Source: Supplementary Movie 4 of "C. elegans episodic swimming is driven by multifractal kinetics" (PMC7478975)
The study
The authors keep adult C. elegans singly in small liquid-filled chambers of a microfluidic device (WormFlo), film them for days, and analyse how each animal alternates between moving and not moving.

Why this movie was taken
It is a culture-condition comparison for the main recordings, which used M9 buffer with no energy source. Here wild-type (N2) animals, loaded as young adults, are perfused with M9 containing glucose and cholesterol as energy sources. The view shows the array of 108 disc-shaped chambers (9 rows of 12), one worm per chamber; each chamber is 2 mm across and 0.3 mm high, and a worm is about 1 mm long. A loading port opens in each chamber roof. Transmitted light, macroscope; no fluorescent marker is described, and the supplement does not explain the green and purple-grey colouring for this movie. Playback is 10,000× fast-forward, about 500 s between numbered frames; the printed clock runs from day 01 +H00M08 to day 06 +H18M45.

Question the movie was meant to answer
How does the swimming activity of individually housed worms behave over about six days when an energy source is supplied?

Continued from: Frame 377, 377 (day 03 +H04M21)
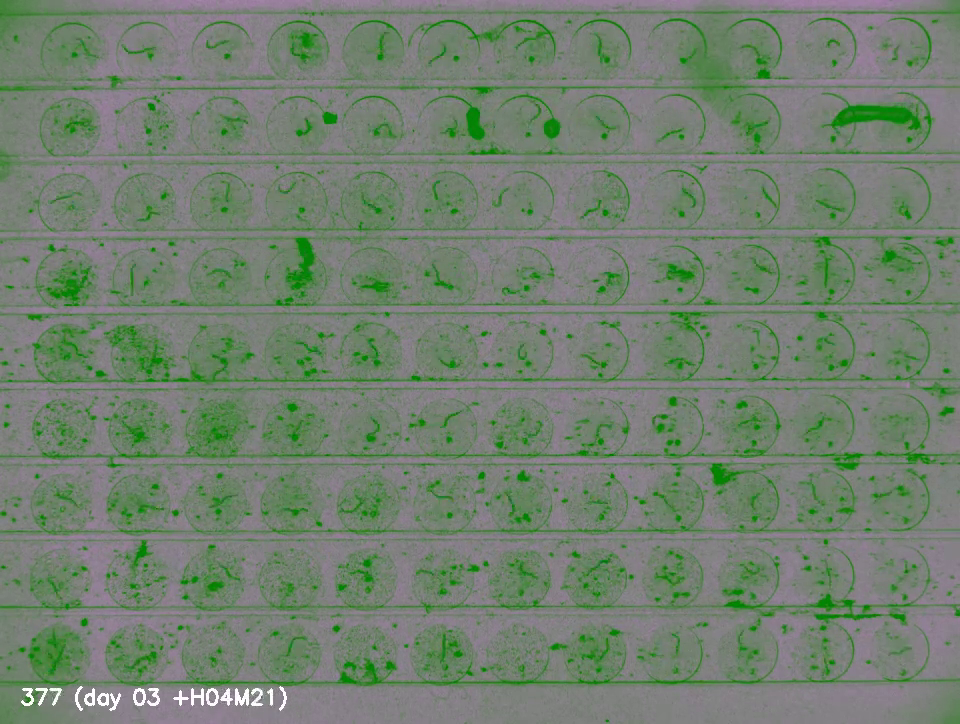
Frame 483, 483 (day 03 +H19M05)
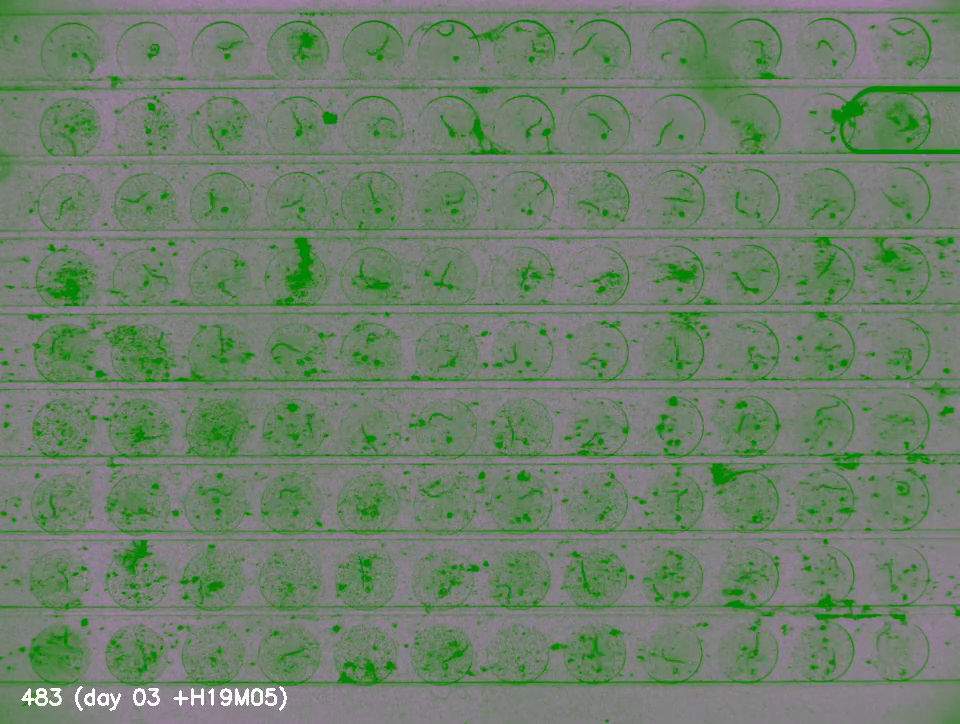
Motor neurons and body-wall muscle keep most worms moving to about 67 hours, with about 97% of comparisons showing new places or bends and no shared arrest. Tight coils in the first and seventh rows are isolated, so they do not suggest general paralysis. The animal in the fourth row's eleventh chamber keeps its lengthwise position until about 18 h of day 3, some 17 hours in all, bending modestly before tilting; it may be resting or hampered by nearby clumps, but is probably alive.

Second-row worms lose liquid again. The old bubbles collapse by about 7 h 40, leaving irregular dark material, then at about 12 h a large bubble covers the last three chambers and afterwards withdraws toward the row's end. The tenth chamber's worm appears to change pose once uncovered, but the last chamber's worm cannot be judged.

The fourth-row deposit persists unchanged, favouring particles over the gas remnant suggested earlier. Speckling rises slightly in some third-row chambers, possibly from microbes, but fuel use remains unresolved.

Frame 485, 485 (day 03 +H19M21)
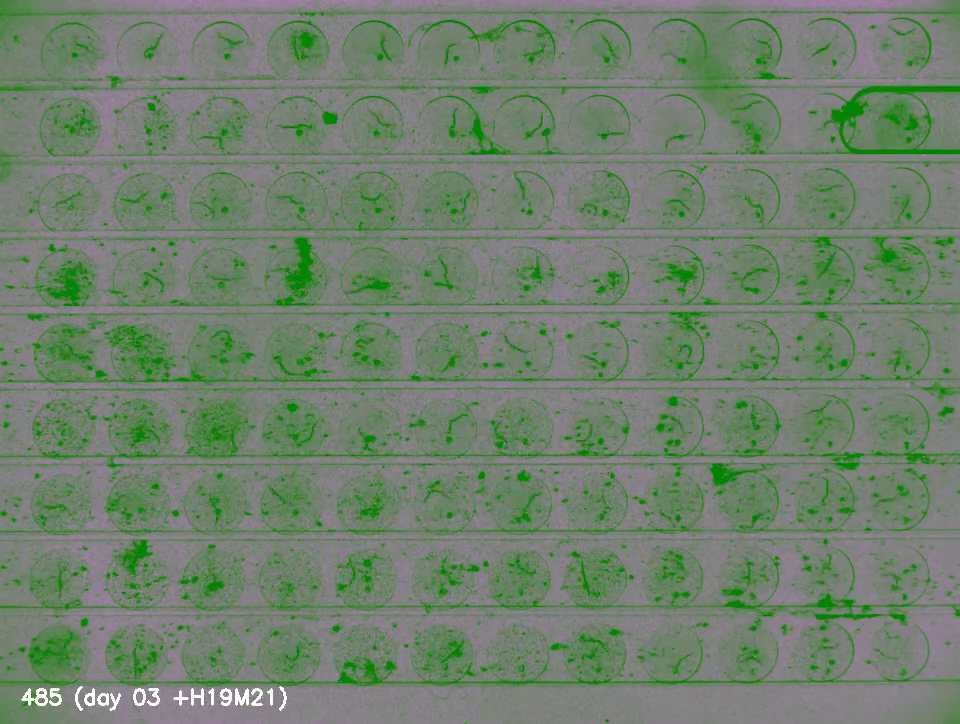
Motor neurons and body-wall muscle keep most worms moving at about 67 hours, with nearly every clear animal taking a new bend or position within these 16 minutes and neighbours changing independently. The tight coils in the first and seventh rows have both opened, so those deep bends were reversible rather than contracture or paralysis. Worms among clumps in the fifth and sixth rows also change pose while the clumps stay put, so flow is unlikely to be moving them.

A minority change little. The second worm of the third row keeps a similar V-shaped bend in the same place, and the last worm of the first row keeps its arc along the chamber's upper edge. These may be rest bouts of minutes, although brief strokes between samples would be missed. The fourth row's eleventh animal still holds its tilt, so it remains possibly resting or hampered.

The second-row bubble and the deposits are essentially unchanged, and fuel use remains unresolved.

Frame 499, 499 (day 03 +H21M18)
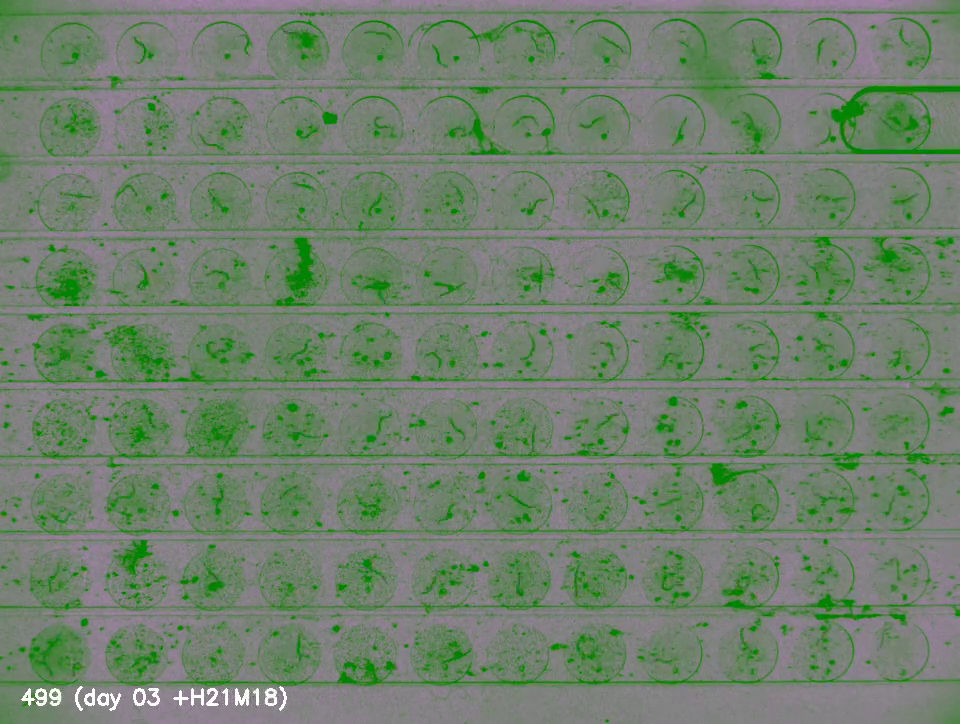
Motor neurons and body-wall muscle keep most worms moving to about 69 hours, with no shared arrest over these two hours. In the middle of the fourth to seventh rows, clear animals take a new bend or place in almost every sample, passing through straight, C- and S-shaped postures while nearby clumps stay put. The fifth row's third worm moves from extended poses into a ring, another deep bend that probably reflects strong one-sided contraction.

The third row's second worm has left its V-shaped bend and the first row's last worm has changed its arc, so both earlier poses were reversible, as in short rest bouts. The fourth row's seventh worm lies crosswise over a clump in most samples but not all; it may return there to rest or be partly held by the material. The eleventh is too faint to judge.

The second-row bubble and deposits barely change. Sustained movement suggests usable fuel remains, but not whether it is glucose, stored fat or microbes.

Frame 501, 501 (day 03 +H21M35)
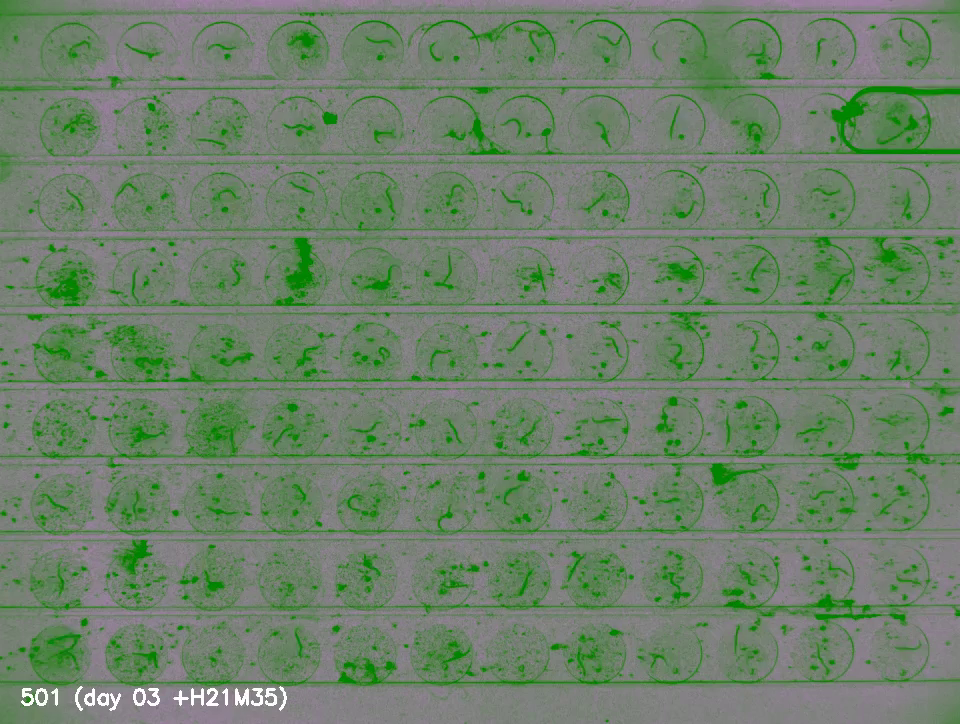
Motor neurons and body-wall muscle keep most worms moving at about 69 hours, with neighbours changing pose independently and no shared arrest over these 17 minutes. The fifth row's third worm has opened its ring into an extended shape, so that deep bend was reversible too. The sixth row's tenth worm straightens along one side of its chamber while the clumps around it stay put, which points to its own muscle rather than flow.

Two doubtful animals can now be judged better. The worm in the second row's last chamber, inside the bubble's outline, changes from a compact pose to a longer diagonal one, so it is alive and probably retains liquid around it. The fourth row's eleventh worm shows clearly as a curved body in a new pose, which favours earlier rest or partial hindrance over lasting immobility.

A few animals, including the last of the first row and the second of the third, keep similar bends, as in short rests or by chance. The bubble and clumps barely change, and fuel use remains unresolved.

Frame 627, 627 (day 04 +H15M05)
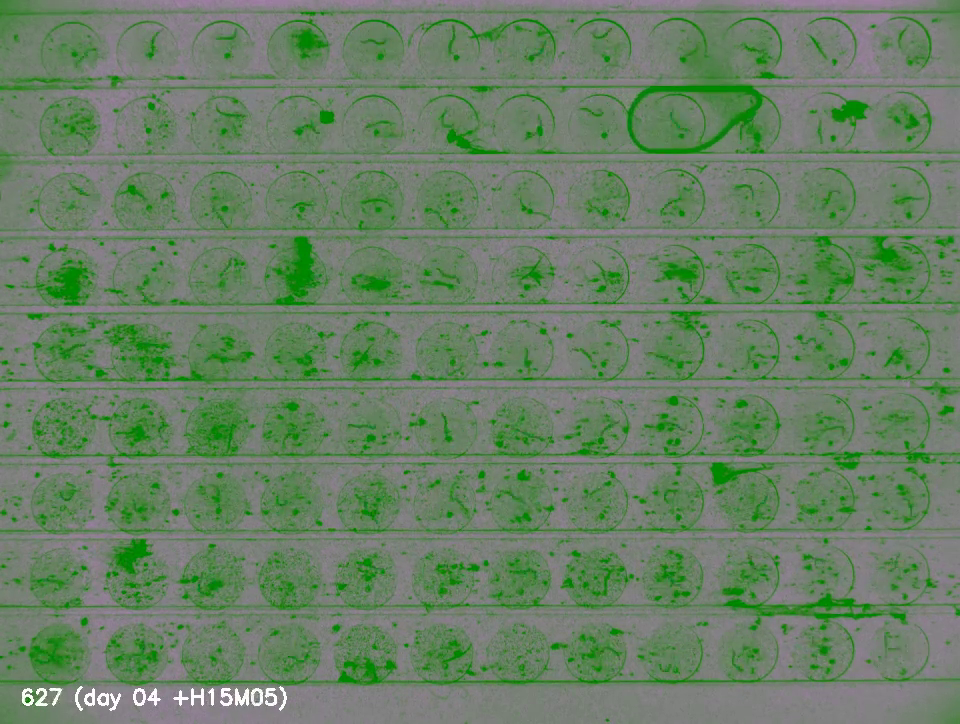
Motor neurons and body-wall muscle still move most visible worms at about 87 hours, but activity has begun to thin. About 90% of comparisons between samples 17 minutes apart now show a change, below the near-complete movement of the first two days. A few animals have settled: the first row's eleventh bends for the last time at about 6 h 30 of day 4 and then keeps one diagonal, the fifth row's fifth takes a fixed diagonal among clumps from about 11 h, and the last row's sixth lies unchanged over a clump throughout. Each could be resting, trapped or failing. The fourth row's seventh worm also stays over its clump.

Second-row worms first regain liquid as the end bubble collapses by about 6 h 30, leaving dark material. From about 7 h 50 new bubbles run along the row, displacing the deposit beside the sixth chamber, and one then stands over the eighth and ninth and slowly retreats. The ninth chamber's worm takes different poses under it, so liquid and enough oxygen remain.

More worms look faint, though moving ones are measurably no narrower, and several chambers are more finely speckled, notably the third row's eighth. Microbial growth is plausible, but debris is possible.

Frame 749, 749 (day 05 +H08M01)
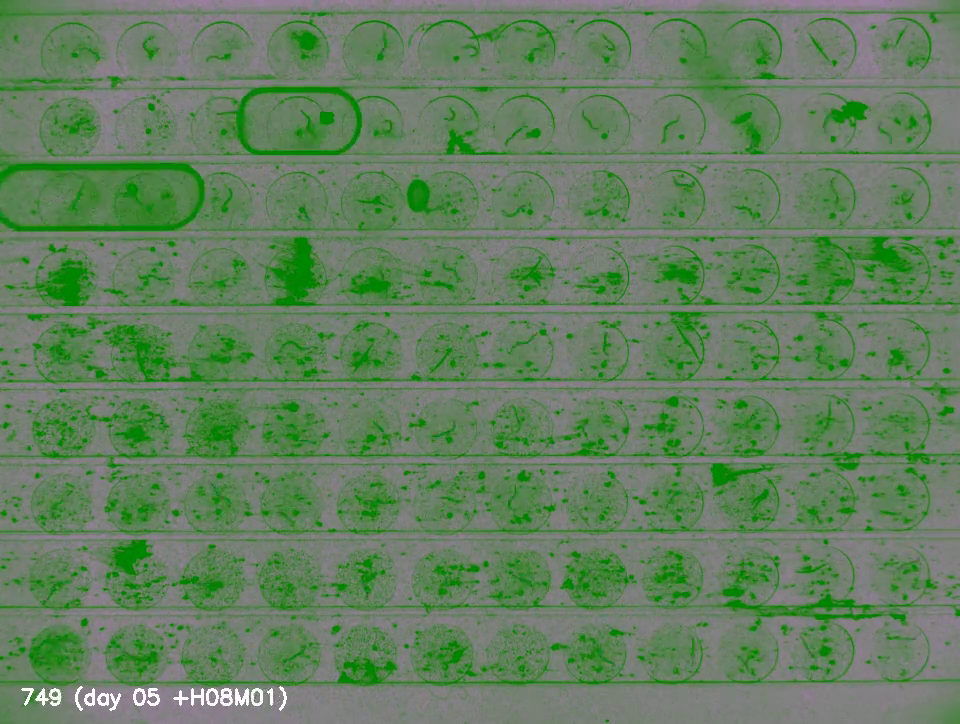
Motor neurons and body-wall muscle still move most clearly visible worms at about 104 hours, so the population has not arrested, but the active share is falling. About 83% of comparisons between samples 17 minutes apart show a change, and about eight of some 100 occupied chambers show almost none over these 17 hours. In other chambers worms pass through straight, hooked and S-shaped poses at independent times.

The first row's eleventh and the fifth row's fifth worms keep their diagonals throughout. The fifth row's sixth and ninth and the seventh row's tenth also settle into straight oblique poses during this interval. Unlike earlier rests, none is seen to recover; death, long quiescence or trapping among clumps are possible.

Second- and third-row worms face repeated bubble arrivals and shrinkage. The third row's fifth worm holds a similar arc before and beneath one, then lies nearly straight for about seven hours after the bubble rolls aside, perhaps resting or impaired. The second row's fourth changes pose beneath a new bubble, so it probably retains liquid. Clumps hide some lower-row animals, so part of the loss could be concealment, and fuel use remains unresolved.

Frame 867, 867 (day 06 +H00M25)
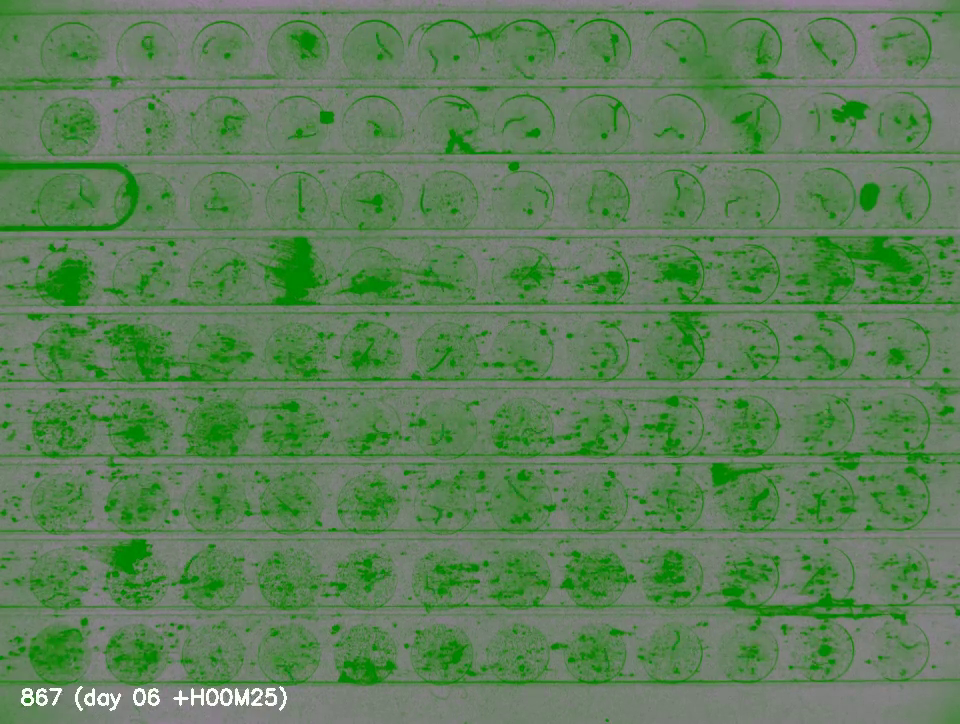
Motor neurons and body-wall muscle still bend most clearly visible worms at about 120 hours, so motor function survives into the sixth day. In the last row the ninth and twelfth worms take a new pose in nearly every sample. Across the array, however, only about 72% of comparisons between samples 17 minutes apart now show a change, and about thirteen of some 100 occupied chambers show almost none.

Failure has become more likely in these animals. The first row's eleventh and the fifth row's fifth keep the same diagonals, now some 42 and 37 hours after they last clearly bent, and the third row's fifth still lies nearly straight beside its port while dark material gathers on it. The seventh row's fourth, still moving early in the interval, settles obliquely by about 13 h 30 of day 5. Death is increasingly plausible, though quiescence or trapping remain possible.

Bubbles clear from the second row's fourth chamber, whose worm has new poses, and retreat to the middle of the third row's second. The third row's first worm is freed for several hours, then covered again, and keeps changing pose under gas, so it survives. Late movement shows usable energy remains, but its source is unmeasured.

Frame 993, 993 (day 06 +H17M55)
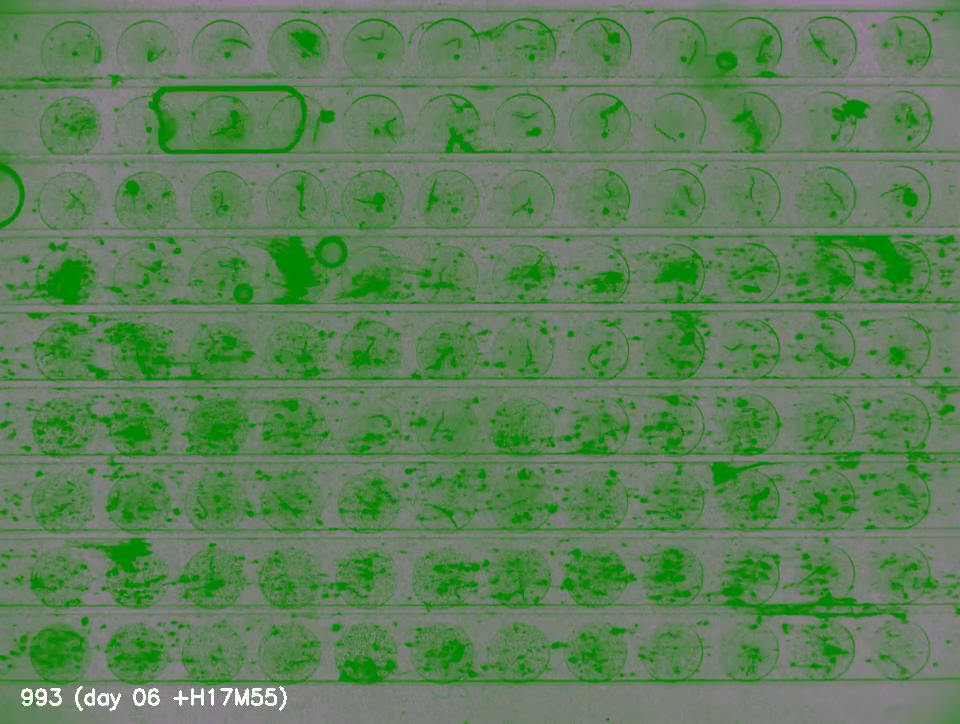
Motor neurons and body-wall muscle still move many worms at about 138 hours, so usable energy lasts late into day 6. The active share keeps falling: about 63% of comparisons between samples 17 minutes apart show a change, and about nineteen of some 100 occupied chambers show almost none across these 17 hours. The third row's first worm, freed as its bubble withdraws, changes pose in every sample, as does the second row's fourth, and the third row's third in nearly all.

Between about 2 and 3 h of day 6, large bubbles sweep along the second and third rows and small ones appear lower down. The active worms beneath keep moving afterwards, so the sweep did not arrest them.

Still animals remain still. The first row's eleventh and the fifth row's fifth keep their diagonals, 50 hours and more after settling, and the third row's fifth remains beside its port. The third row's fourth stands upright above its port, then tilts slightly. Dark material enlarges on or beside several immobile bodies, as in the first and second rows' eighth chambers, probably deposits or microbes that an inactive worm no longer sweeps away. Death is now likelier than rest, though trapped living worms remain possible. The array has therefore diverged, and glucose's contribution remains untested here.

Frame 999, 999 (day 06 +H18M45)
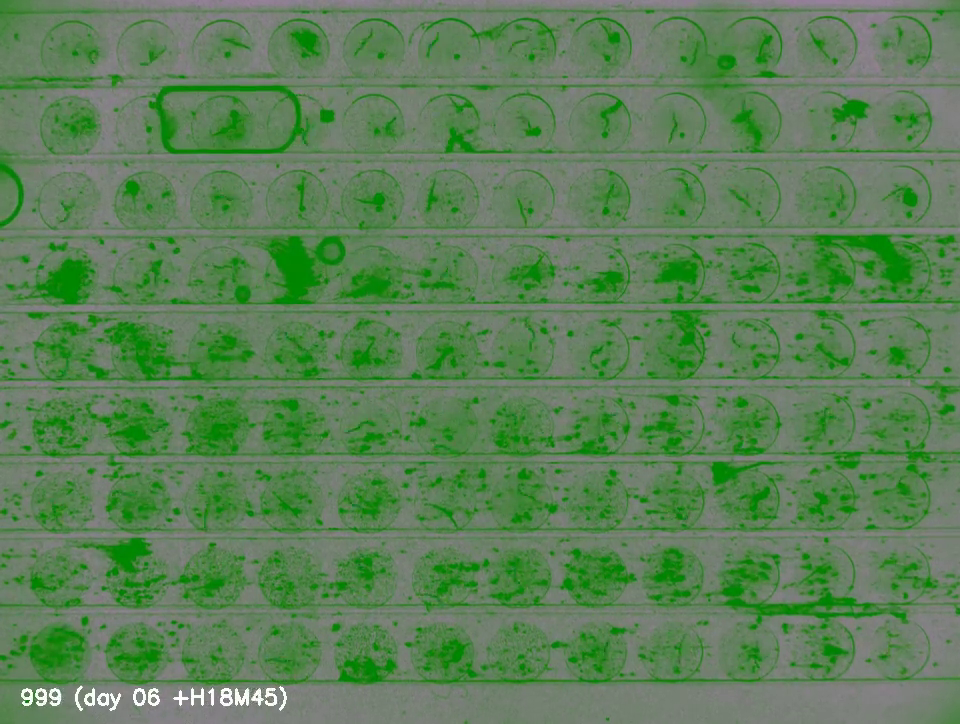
Motor neurons and body-wall muscle are still bending many worms as the recording ends, about 139 hours in, so these animals keep usable energy and working motor circuits. In these last 50 minutes the fifth row's fourth worm goes from upright to curved to diagonal, and the seventh goes from nearly straight to wavy near its chamber's top. The sixth row's fifth and the second row's ninth also change pose in successive samples, while nearby clumps stay put, which points to muscle rather than flow.

The inactive group is now large. About 63 of some 100 occupied chambers show any change and 46 change in every sample, while 38 show none, including the first row's eleventh, the fifth row's fifth and the third row's fourth and fifth. The seventh row's fourth and sixth also stay fixed; both were seen bending earlier, so they are worms rather than debris. Some of the 38 may be faint worms hidden by clumps, or animals resting for less than an hour.

Long-lasting activity in about half to two thirds of animals, with progressive loss in the rest, is therefore this movie's main outcome. It fits glucose helping to sustain swimming, but stored fat or microbes could contribute, and separating swimming from rest needs faster recordings.

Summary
In *C. elegans*, motor neurons alternate contraction and relaxation of the body-wall muscle to make swimming bends, paid for by stored fat, glycogen and any usable fuel supplied. On days 1 and 2, nearly every one of about 101 occupied chambers showed a new place or bend between samples 17 minutes apart (about 99% of comparisons). Coils opened again, so they were passing deep bends, and neighbours changed independently with no shared arrest.

Clumps built up gradually from the first hours, mainly in the lower six rows. Bubbles repeatedly entered some rows from late day 1, yet several worms beneath them kept moving, and some animals that had held one pose for minutes to 17 hours moved again.

Activity then declined steadily: about 96% of comparisons showed a change on day 3, 87% on day 4, 75% on day 5 and 63% on day 6. From late day 3 individual worms settled into fixed poses without recovering, probably failing or dead, while many others were still bending at about 139 h.

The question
The movie answers it mostly. With glucose and cholesterol supplied, activity is sustained for about three days, then falls gradually because more animals become persistently still, without population-wide arrest. At the end, some 63 chambers still show change within 50 minutes and 38 show none. The fall is as strong in the clear first and third rows as in the clumped ones, so hidden worms do not explain it, although faint worms may be missed. Frames 1, 161, 377 and 501 show changing postures; 993–999 show late movers beside fixed animals.

In the unfed comparison (Supplementary Movie 2), measured in the same way, change had already fallen to about 73% by 36–48 h, with 17 of 79 clear chambers almost still, against 99% and none of 101 here. By 84–96 h the figures were about 56% unfed and 85% fed. This favours the energy source prolonging activity, but it is one device each, with different imaging, and microbes are not excluded. In later work, glucose also restored features of bout timing lost in starved worms (PMC9213454).

The movie does not show how swimming and rest are divided, because samples 500 s apart miss strokes and short bouts.

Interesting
1. Deposits grow through day 6 and become streaks along the channels, and dark material also enlarges on or beside immobile worms, as in the third row's fifth and the second row's eighth chambers. This could be microbial biofilm shaped by flow, which active worms sweep away and still ones do not; precipitated cholesterol, eggs or debris are alternatives. Confidence is high for the build-up, low for its identity. Test: stain or culture the effluent, and perfuse glucose or cholesterol alone, with and without antibiotics and worms.

2. Stillness has different outcomes. The sixth row's last worm lay unmoving for about 14 h from late day 1 and then moved again, and the fourth row's eleventh kept nearly one position for about 17 h on day 3 before taking a new pose; the first row's eleventh held its diagonal for about 60 h to the end. This could separate reversible quiescence or hindrance from death. Confidence is moderate. Test: film at video rate and apply light or touch stimuli.

3. Worms beneath bubbles kept bending, so a liquid layer probably remains in their chambers. Gas could nevertheless alter oxygen supply and swimming. Confidence is moderate for retained liquid, low for any effect. Test: introduce air or nitrogen bubbles while measuring oxygen and movement.

